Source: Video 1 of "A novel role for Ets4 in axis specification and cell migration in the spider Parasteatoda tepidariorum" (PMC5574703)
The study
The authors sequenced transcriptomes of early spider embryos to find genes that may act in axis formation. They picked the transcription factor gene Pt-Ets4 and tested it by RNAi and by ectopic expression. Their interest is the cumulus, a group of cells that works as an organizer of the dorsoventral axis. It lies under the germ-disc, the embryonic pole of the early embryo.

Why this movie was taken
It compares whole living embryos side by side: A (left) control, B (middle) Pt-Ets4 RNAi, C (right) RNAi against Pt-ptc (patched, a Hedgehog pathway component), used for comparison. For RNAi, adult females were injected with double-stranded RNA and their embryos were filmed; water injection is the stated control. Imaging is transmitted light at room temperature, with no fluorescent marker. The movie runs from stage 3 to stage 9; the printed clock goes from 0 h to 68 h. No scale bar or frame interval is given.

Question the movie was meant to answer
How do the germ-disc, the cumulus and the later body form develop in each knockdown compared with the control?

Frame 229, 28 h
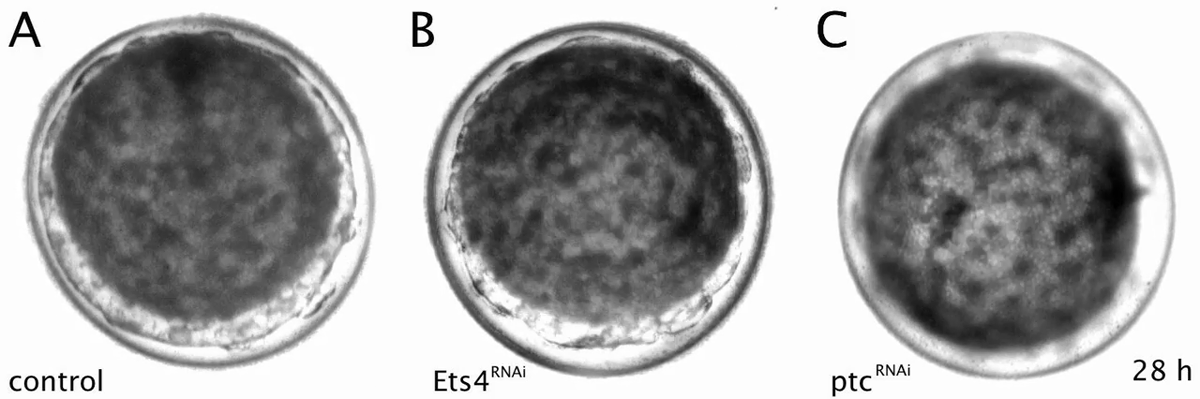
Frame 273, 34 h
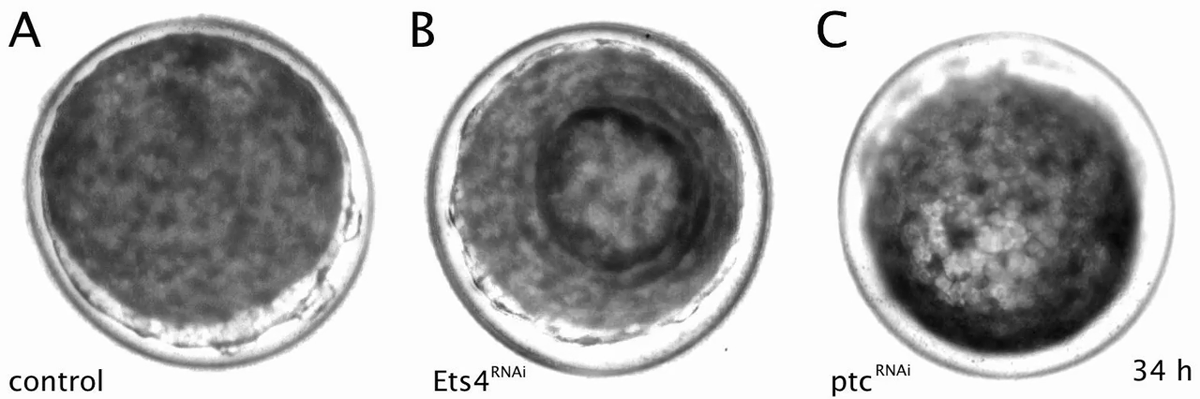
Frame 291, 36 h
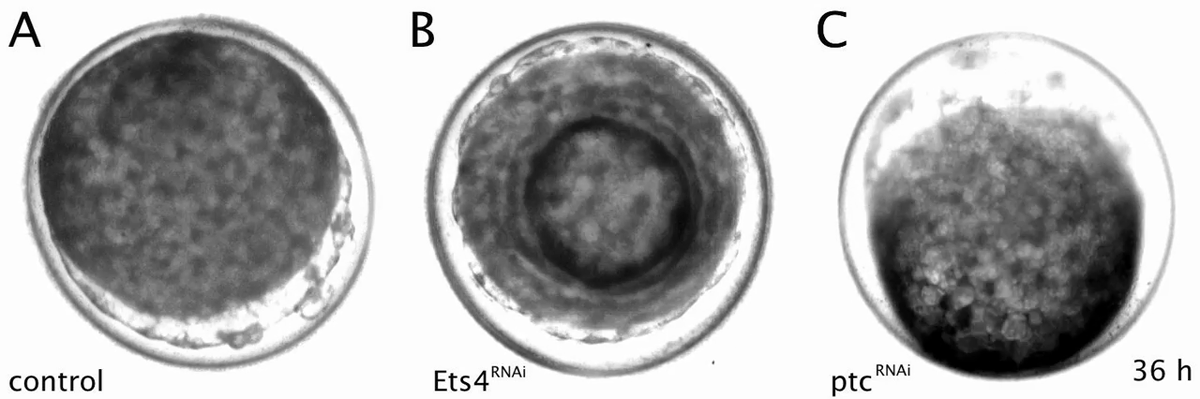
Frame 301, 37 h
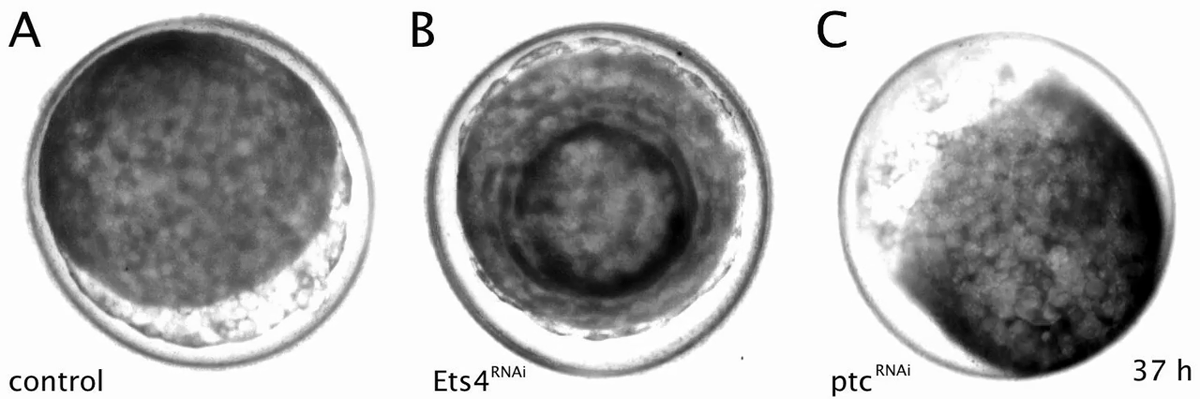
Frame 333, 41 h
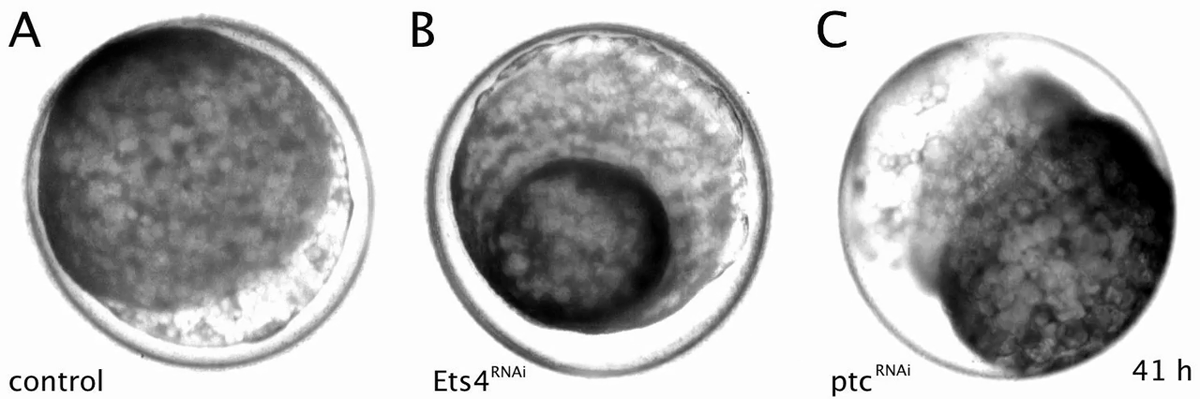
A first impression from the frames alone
A closed dark ring with outer concentric bands appears when no dorsal sector is chosen. Seen: arcs at 27-29 h join into a full ring by about 31 h, with fainter bands outside it. Nothing comparable is visible in the control disc, whose first clear scallops come near 57 h. Inference: these may be radial segment-like zones, or circular folds or rows of deep cells held up because the disc cannot open. The early timing relative to visible control segmentation makes folding or deep-cell sorting a serious alternative to segments.

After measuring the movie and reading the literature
Ring marks where the radial embryo's tube starts
In one filmed spider embryo that stayed radially symmetric, a dark circle closed around the middle of the disc at about 30 hours and rose to become a tube-shaped body, as the authors already report, while the nature of the fainter bands around it is still untested.

What could not be tested comes first: no depth, layer or gene marker exists for 30-37 h in this embryo, so the outer bands cannot be named, and one embryo cannot show that failure to choose a dorsal side causes them.

In a normal spider embryo the cumulus reaches the disc rim and the disc opens there. In the Ets4 knockdown the cumulus disperses and the disc stays radial. The first reader saw a dark ring with fainter bands outside it.

The ring is there in the one filmed Ets4 embryo, and not in the one control or the one ptc embryo. It closes at about frame 246, near 30 h, and deepens until frame 330. Arcs precede it. The control is seen from a similar angle until about 37 h. The outer bands also exceed both comparison panels at frames 246-288, though not clearly at 294; there is usually one per arc, and one joins the ring at an angle.

Later frames tell what the ring is: its outline becomes a dome, then the dark tube. Surface texture converges on the ring around 31-32 h, but one quadrant disagrees and the convergence is weak afterwards. I read the ring as the neck of the posterior tube. This is the authors' account: tube formation from 30 h, this ring and its bands printed in Figure 2, and a ring before the tube in a second embryo. The early timing is therefore tube onset, not a puzzle about segmentation.

The outer bands remain open. The paper shows engrailed in closed rings, but at stage 8, and clear scallops appear on the tube itself at about 49-51 h. The gap between ring and first band narrows in 6 of 8 arcs and is steady in 2; yet in 4 of the 6 it is wider again in the last frames, through band loss or real reopening. By eye the bands fade as the tube rises, but coherence stays at 0.31-0.45, so fading is not measured. Folds at the base of the dome fit best at about 50%, deep-cell rows 28%, segment-like zones 17%. All are inference.

No other movie contains this knockdown. The passages read in five related papers do not describe the bands; the original dpp knockdown paper was not read.

Overall: a correct observation whose main part is already reported. The reader's caution about folding was reasonable; the segment idea is not supported but not excluded. Optical sections with nuclear staining at 30-37 h would decide it.

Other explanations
1. Rows of deep cells, about 28% for the outer bands: dark mobile patches lie under the surface before the arcs form and could align; no marker separates layers. 
2. Segment-like zones, about 17%: engrailed forms closed rings in Ets4 RNAi embryos, but at stage 8, whereas these bands appear at stage 6; stripe-gene patterning begins earlier in normal embryos, so early stripes are not excluded. Against, but not decisive: narrowing gaps in 6 of 8 arcs, the oblique junction, and first clear scallops on the tube at about 49-51 h. 
3. Halo or shadow of the dome edge, about 5%: the bands do not keep a fixed distance from the ring. 
4. View angle for the main ring: unlikely; the control is viewed near disc centre until about 37 h without a ring. The ptc embryo opens centrally and turns, so it is a weaker comparison. 
5. Compression or focus artefact for the main ring: unlikely, since it becomes a three-dimensional tube.

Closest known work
Nearest: PMC5574703 (source, opened): same embryo, same ring, same tube. Left as new: only the measured presence and behaviour of one or two outer bands in one embryo. It calls the phenotype rather similar to Pt-dpp knockdown. 
PMC7128009 (opened, passages): reviews persisting radial symmetry after Dpp knockdown; no bands in passages read. 
PMC7128006 (opened, passages): reviews symmetry breaking and ptc versus Ets4; no bands in passages read. 
PMC11206446 (opened, passages): concentric and striped gene expression, not visible bands in radialized embryos. 
PMC7128004 (opened, passages): tube-shaped posterior in normal tarantula development, much later. 
PMC7082966 (opened, passages): review, nothing on these bands. 
The 2006 Akiyama-Oda and Oda dpp RNAi paper did not come up in the searches and was not read, so print novelty of the bands is not established.

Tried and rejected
A first ring score (fraction of dark angles, small radii allowed) was rejected: blobs and the cumulus scored up to 0.97 in other panels or before the ring. A first coherence measure starting 84 px from the centre was rejected because the ring flank entered it, and coherence at small radii is high with or without rings; it was repeated 12 px outside the ring. The statements that the bands stay at one radius and fade were narrowed after rechecking a check. Reading the bands as a count of segments was dropped because most arcs show one band.

